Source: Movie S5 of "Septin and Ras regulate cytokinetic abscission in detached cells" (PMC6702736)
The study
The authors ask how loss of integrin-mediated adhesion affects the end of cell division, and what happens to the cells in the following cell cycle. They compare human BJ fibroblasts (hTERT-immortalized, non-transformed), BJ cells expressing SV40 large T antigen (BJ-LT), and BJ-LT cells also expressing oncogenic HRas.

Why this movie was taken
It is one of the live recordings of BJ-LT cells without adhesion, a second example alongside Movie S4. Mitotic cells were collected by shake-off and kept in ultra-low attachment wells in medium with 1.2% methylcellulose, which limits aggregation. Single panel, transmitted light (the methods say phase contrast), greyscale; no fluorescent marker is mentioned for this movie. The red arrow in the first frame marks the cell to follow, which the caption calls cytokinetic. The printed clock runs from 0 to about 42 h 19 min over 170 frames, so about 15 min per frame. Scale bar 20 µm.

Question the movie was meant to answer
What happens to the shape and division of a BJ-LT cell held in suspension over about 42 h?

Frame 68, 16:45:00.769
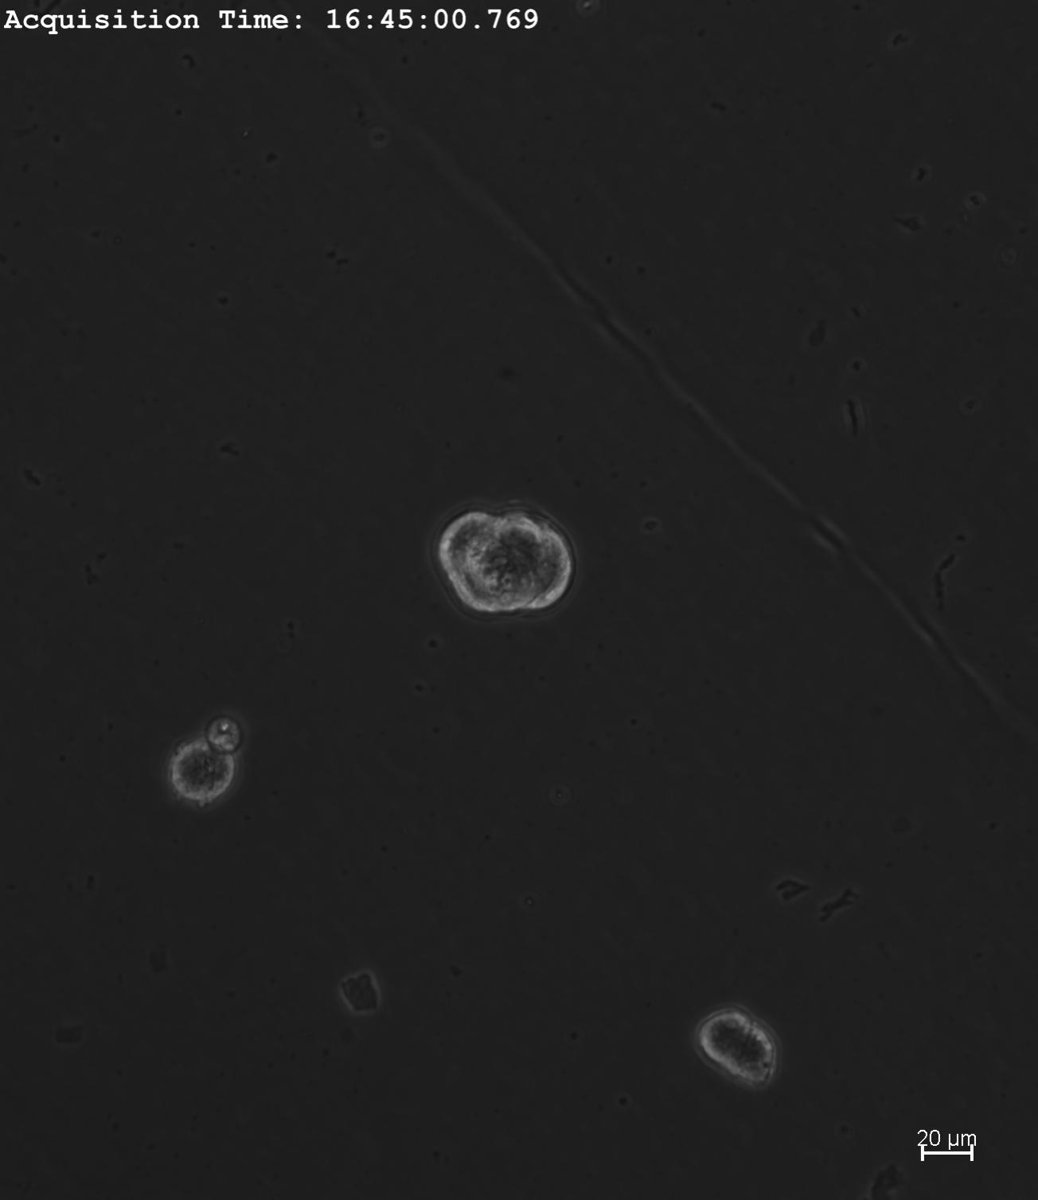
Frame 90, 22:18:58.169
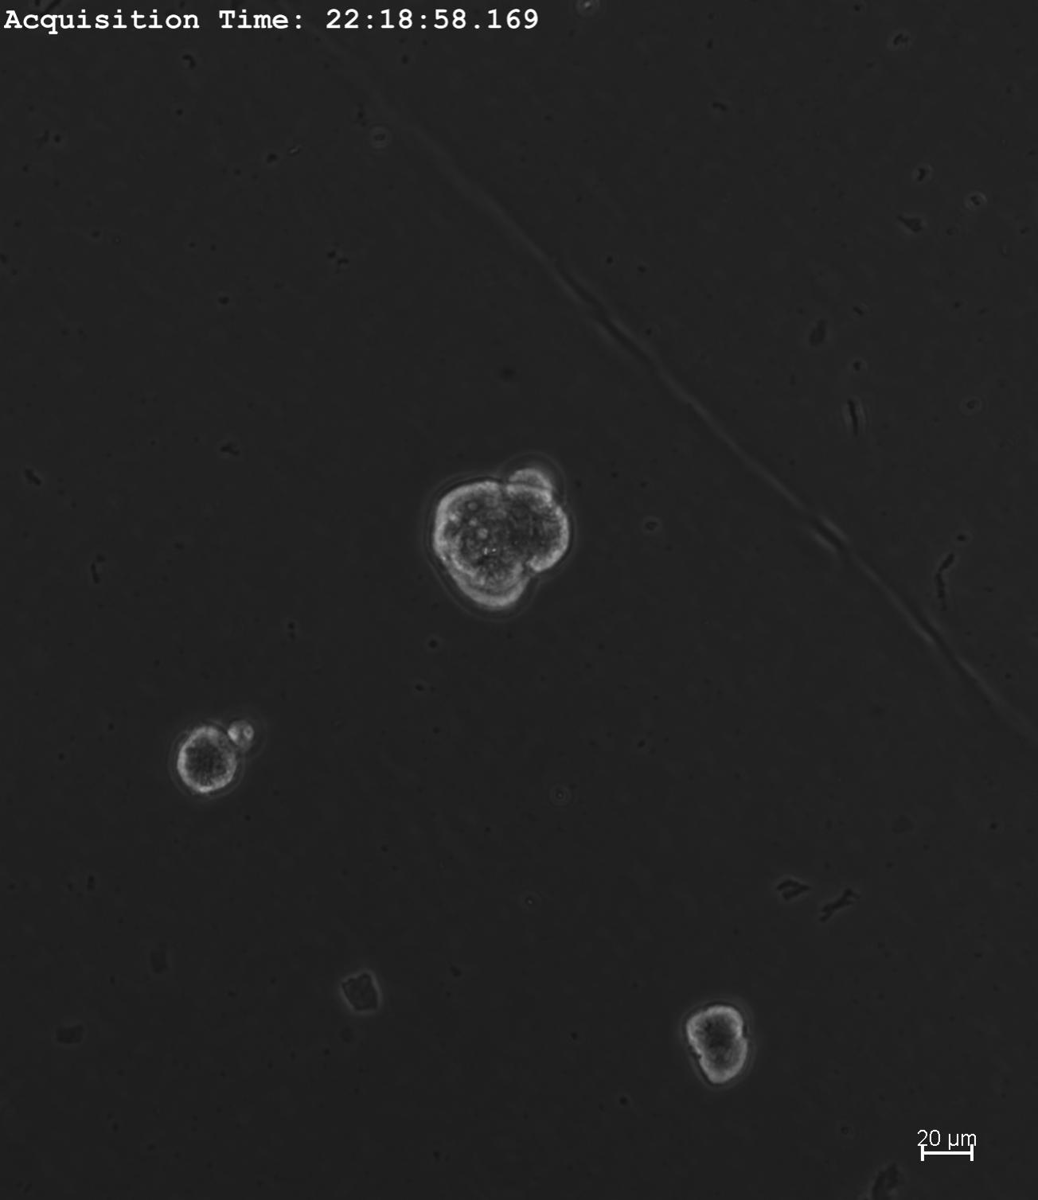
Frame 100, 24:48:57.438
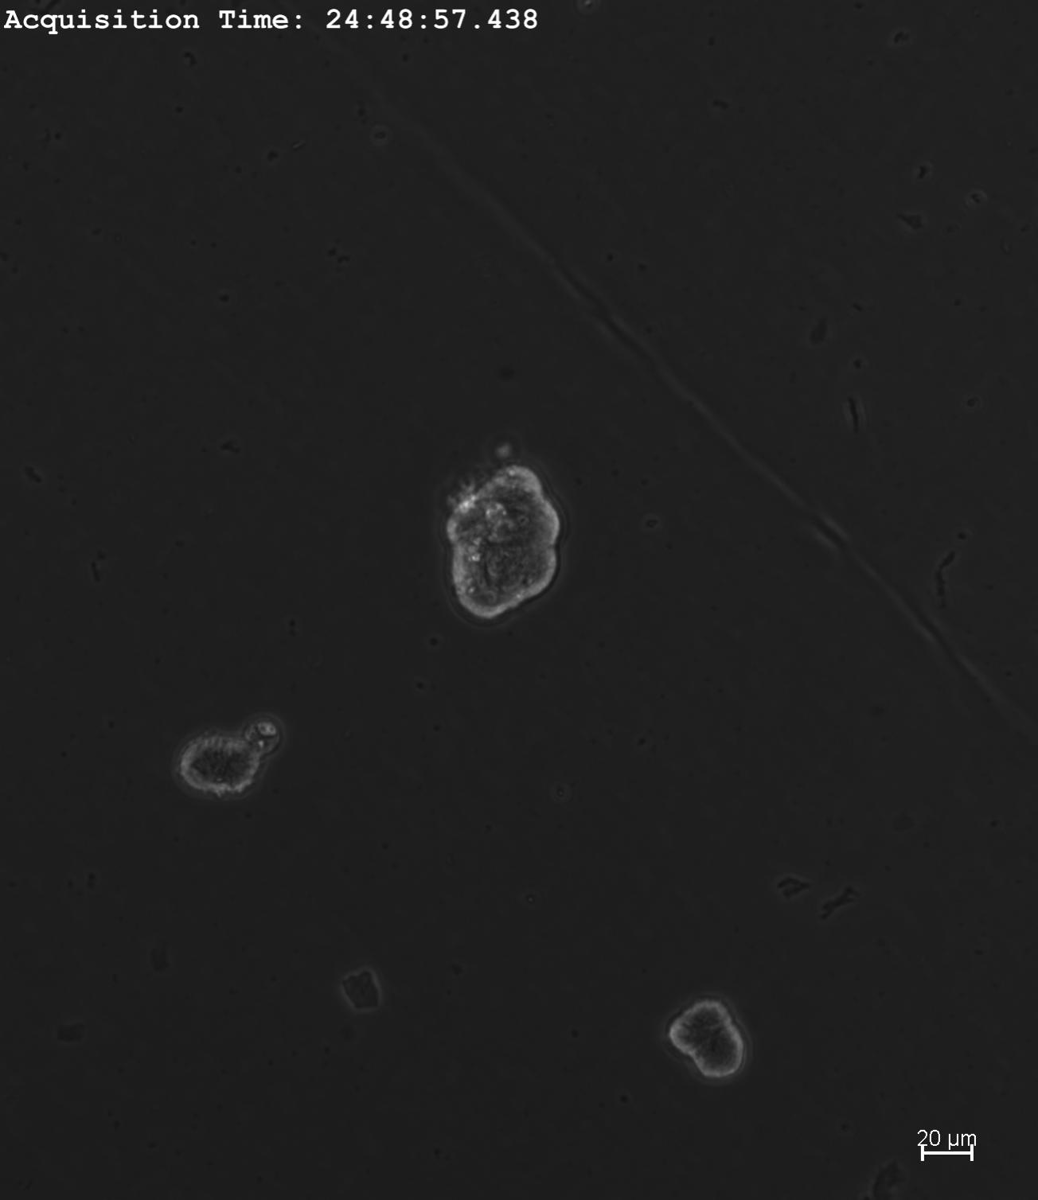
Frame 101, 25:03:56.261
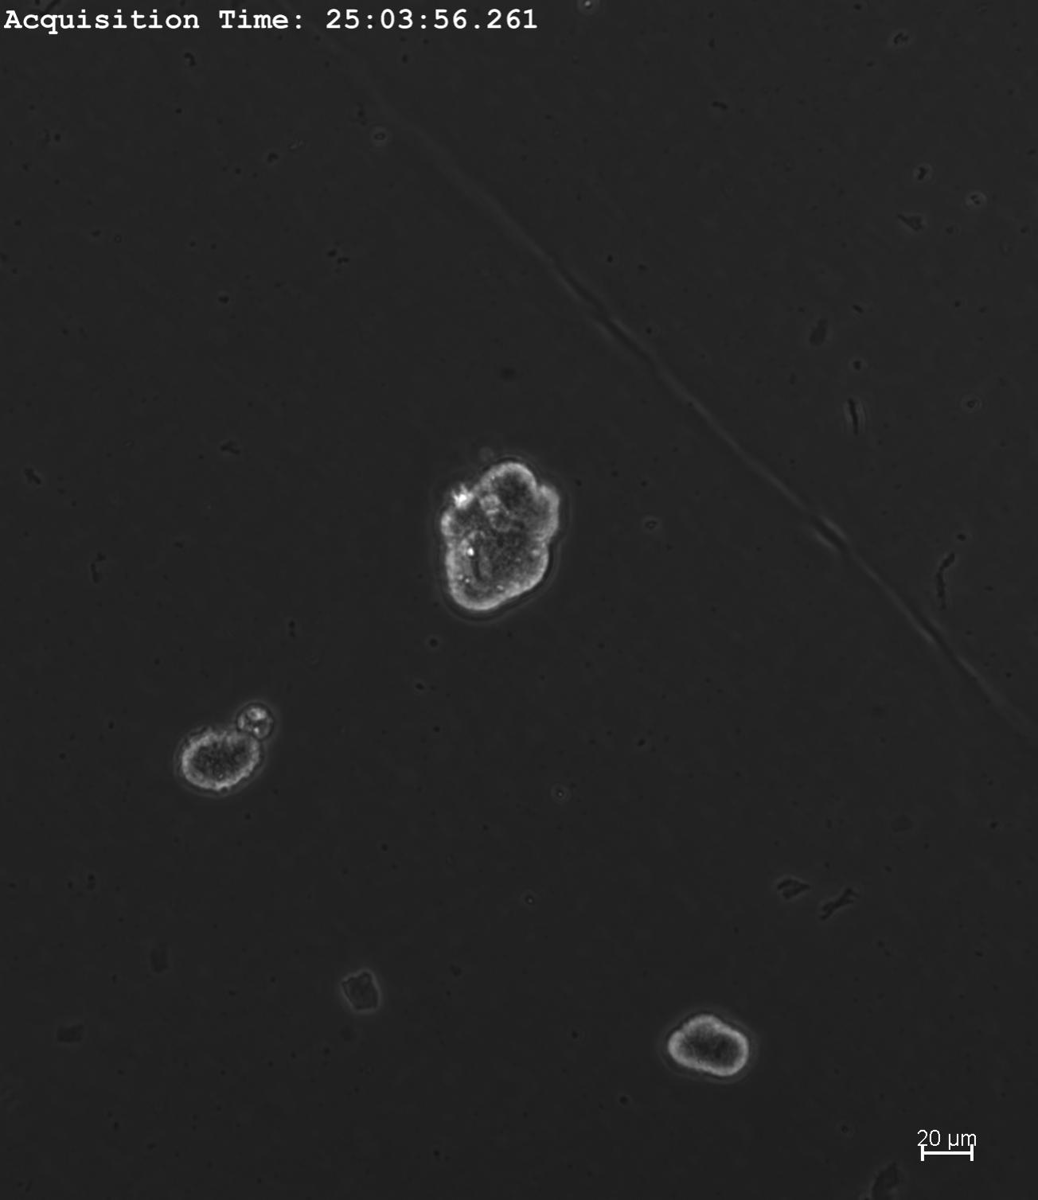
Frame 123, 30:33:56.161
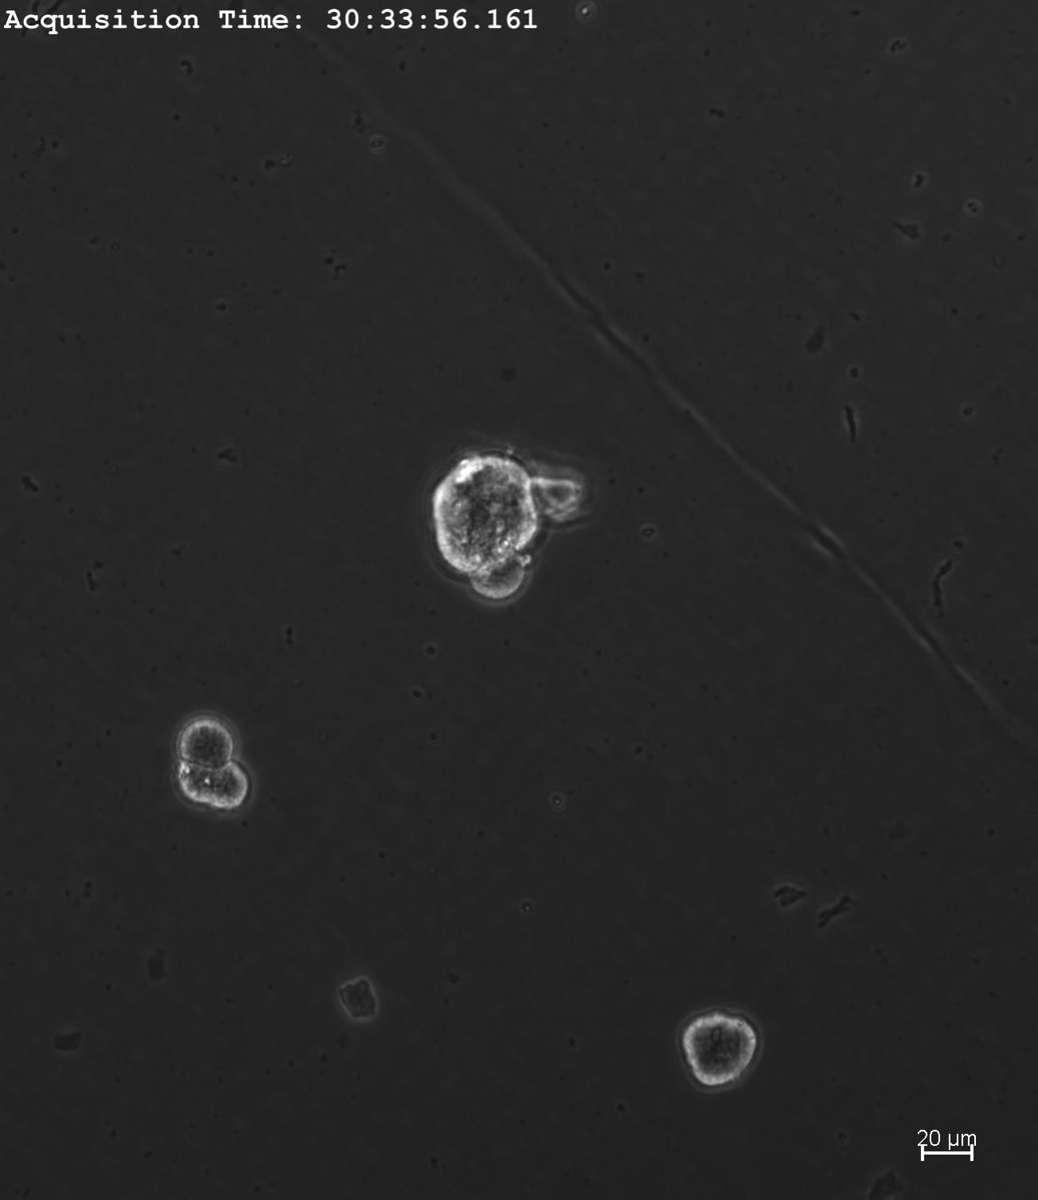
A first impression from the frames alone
Two chain-opening episodes about 5.5 h apart could be the two halves entering mitosis separately. Seen: the two-lobed cell opens to about 50 µm as a three-lobed chain at 20 h 34 min and folds back. It opens again to a blebbing chain at 26 h 04 min, and three lobes recur later. Established: nuclei sharing one mitotic cytoplasm usually enter mitosis nearly together, because active CDK1 spreads. Inference: if each episode is one half dividing, the lag would suggest that the halves no longer shared cytoplasm freely, so they were sealed or abscised but stuck together. The first opening, about 20 h after the starting cytokinesis, is a plausible cycle length. If the episodes are not mitoses, a substrate-free cell that extends into a chain and refolds twice is itself unexplained. No chromosomes are visible.

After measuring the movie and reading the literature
Joined sister cells may divide hours apart
In one floating human cell whose two halves never came apart, one half seems to divide about 20.5 hours into the recording and the other about 5.5 hours later, but without a DNA label this is not proven.

When a fibroblast divides without a surface to grip, the furrow closes most of the way but the halves stay joined by a thin bridge. With SV40 large T antigen the cell keeps cycling, and the source paper reports that such two-lobed cells become four-lobed after 24-25 h. Do the two halves divide together?

Three decisive tests are missing: no DNA label, no continuous identity for each half, no dye exchange across the bridge. What follows is shape evidence from one cell.

The observation holds. Over the first 78 frames the arrowed cell is a compact doublet, median length 35 µm and never above 44. It opens to 55 µm at frame 83 (20:34) and to 51 µm at frame 105 (26:04), 5.5 h apart. A tighter outline gives 49 and 46 µm. No background change falls in either episode.

By eye these look like two divisions. First, a smooth round lobe precedes a chain in which one half has a new waist and the other is a single lobe, with blebs. Later a smooth sphere appears beside a blebbing lobe; 15 min on there is one smooth ellipsoid and two smaller spheres, the end one blebbing hard. My numerical scores for rounding and blebbing did not confirm this: unrelated frames score as high.

Two pieces help. The paper's Fig. 2a '25 hours' panel appears to be frame 105, its arrows giving two lobes to the ellipsoid and one to each small sphere, as expected if one half had already divided. In Movie S4, in a later cycle, lobes round and split one at a time about 1.25 h apart, one showing a plate-like bar. Against this, the first-cycle stagger is clear in only 1 of 3 suspended BJ-LT cells. S4's first cycle is unreadable and includes a large single sphere at about 17-18 h that might be joint rounding; the other cell in the main movie is only suggestive. An adherent binucleate cell in S11 appears to round once, with one DNA mass.

The claim that the halves were sealed or cut is untested and not required. Septin stays at the bridge in about 90% of these cells at 24 h; a narrow bridge that fails to couple them fits as well, and abscised but adhering sisters cannot be excluded.

The paper reports the outcome and prints the second event, but not, in the passages read, the stagger. The nearest paper, PMC3741384, noted heterogeneous cycle phases (data not shown) and chains that fold up. What is left as new is a possible timing gap within one cell, at about 55-60%.

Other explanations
1. Both halves divided near 20.5 h and 26 h is only a mechanical reopening (about 0.2). For: frame 82's far half is elongated; the cell changes shape throughout; my blebbing and rounding scores do not single out the second episode. Against: frame 83's far half is a single lobe; a smooth sphere and, by eye, strong blebbing accompany the split at 104-105; no comparable opening in frames 1-78.
2. The 20.5 h episode is a reopening of the first furrow and only 26 h is mitosis, of one half or of both together (about 0.15). For: the cell had a deep waist at frame 43 without division; the paper dates division to 24-25 h. Against: a new waist inside one half and blebs at 83-85.
3. Already abscised sisters merely sticking together, so the timing gap is ordinary sister variability (about 0.15; overlaps the best explanation). For: about 10% lack bridge septin at 24 h. Cannot be excluded.
4. Neither is a mitosis (about 0.05). Against: timing near one cycle, about 80% of BJ-LT cells more than bilobular at 25 h in Fig. 2b, the plate-like bar in S4.
5. Imaging artefact: focus differs slightly between lobes at 81 and 105, but no background change falls in the episodes.

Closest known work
PMC3741384 (opened; cytokinesis-blocked multilobular mouse GD25 fibroblasts in suspension) is the nearest: the cycle 'was delayed and the phases were heterogeneous in duration (data not shown)', and bead-like chains of four bodies bend into tight structures. That covers chain opening and refolding. Left as new: a possible timing gap between the two halves of one cell, in one human BJ-LT cell.
PMC6702736 (opened; source): same cell and event, tetra-lobular at 24-25 h; timing between halves not reported.
PMC5823655 (keyword passages only): suspended fibroblasts later separated by tension; no exchange or synchrony test in those passages.
PMC7594744 (keyword passages): bridge-connected mouse ES sisters exchange GFP and behave alike, the opposite expectation, in another cell type.

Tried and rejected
Contour roughness and best-circle arc were tried as objective signs of blebbing and rounding; both scored high in unrelated frames and are not used as evidence. Projected area rises during each opening, but its medians (792, 842, 917 µm² for frames 1-78, 88-101, 110-135, halo included) show no clean steps. S4 length was too contaminated by the attached body to date divisions, and the S3 micrometre values in a check are discarded because the scale-bar reading caught the label text. The upper-left cell of the main movie is suggestive only.

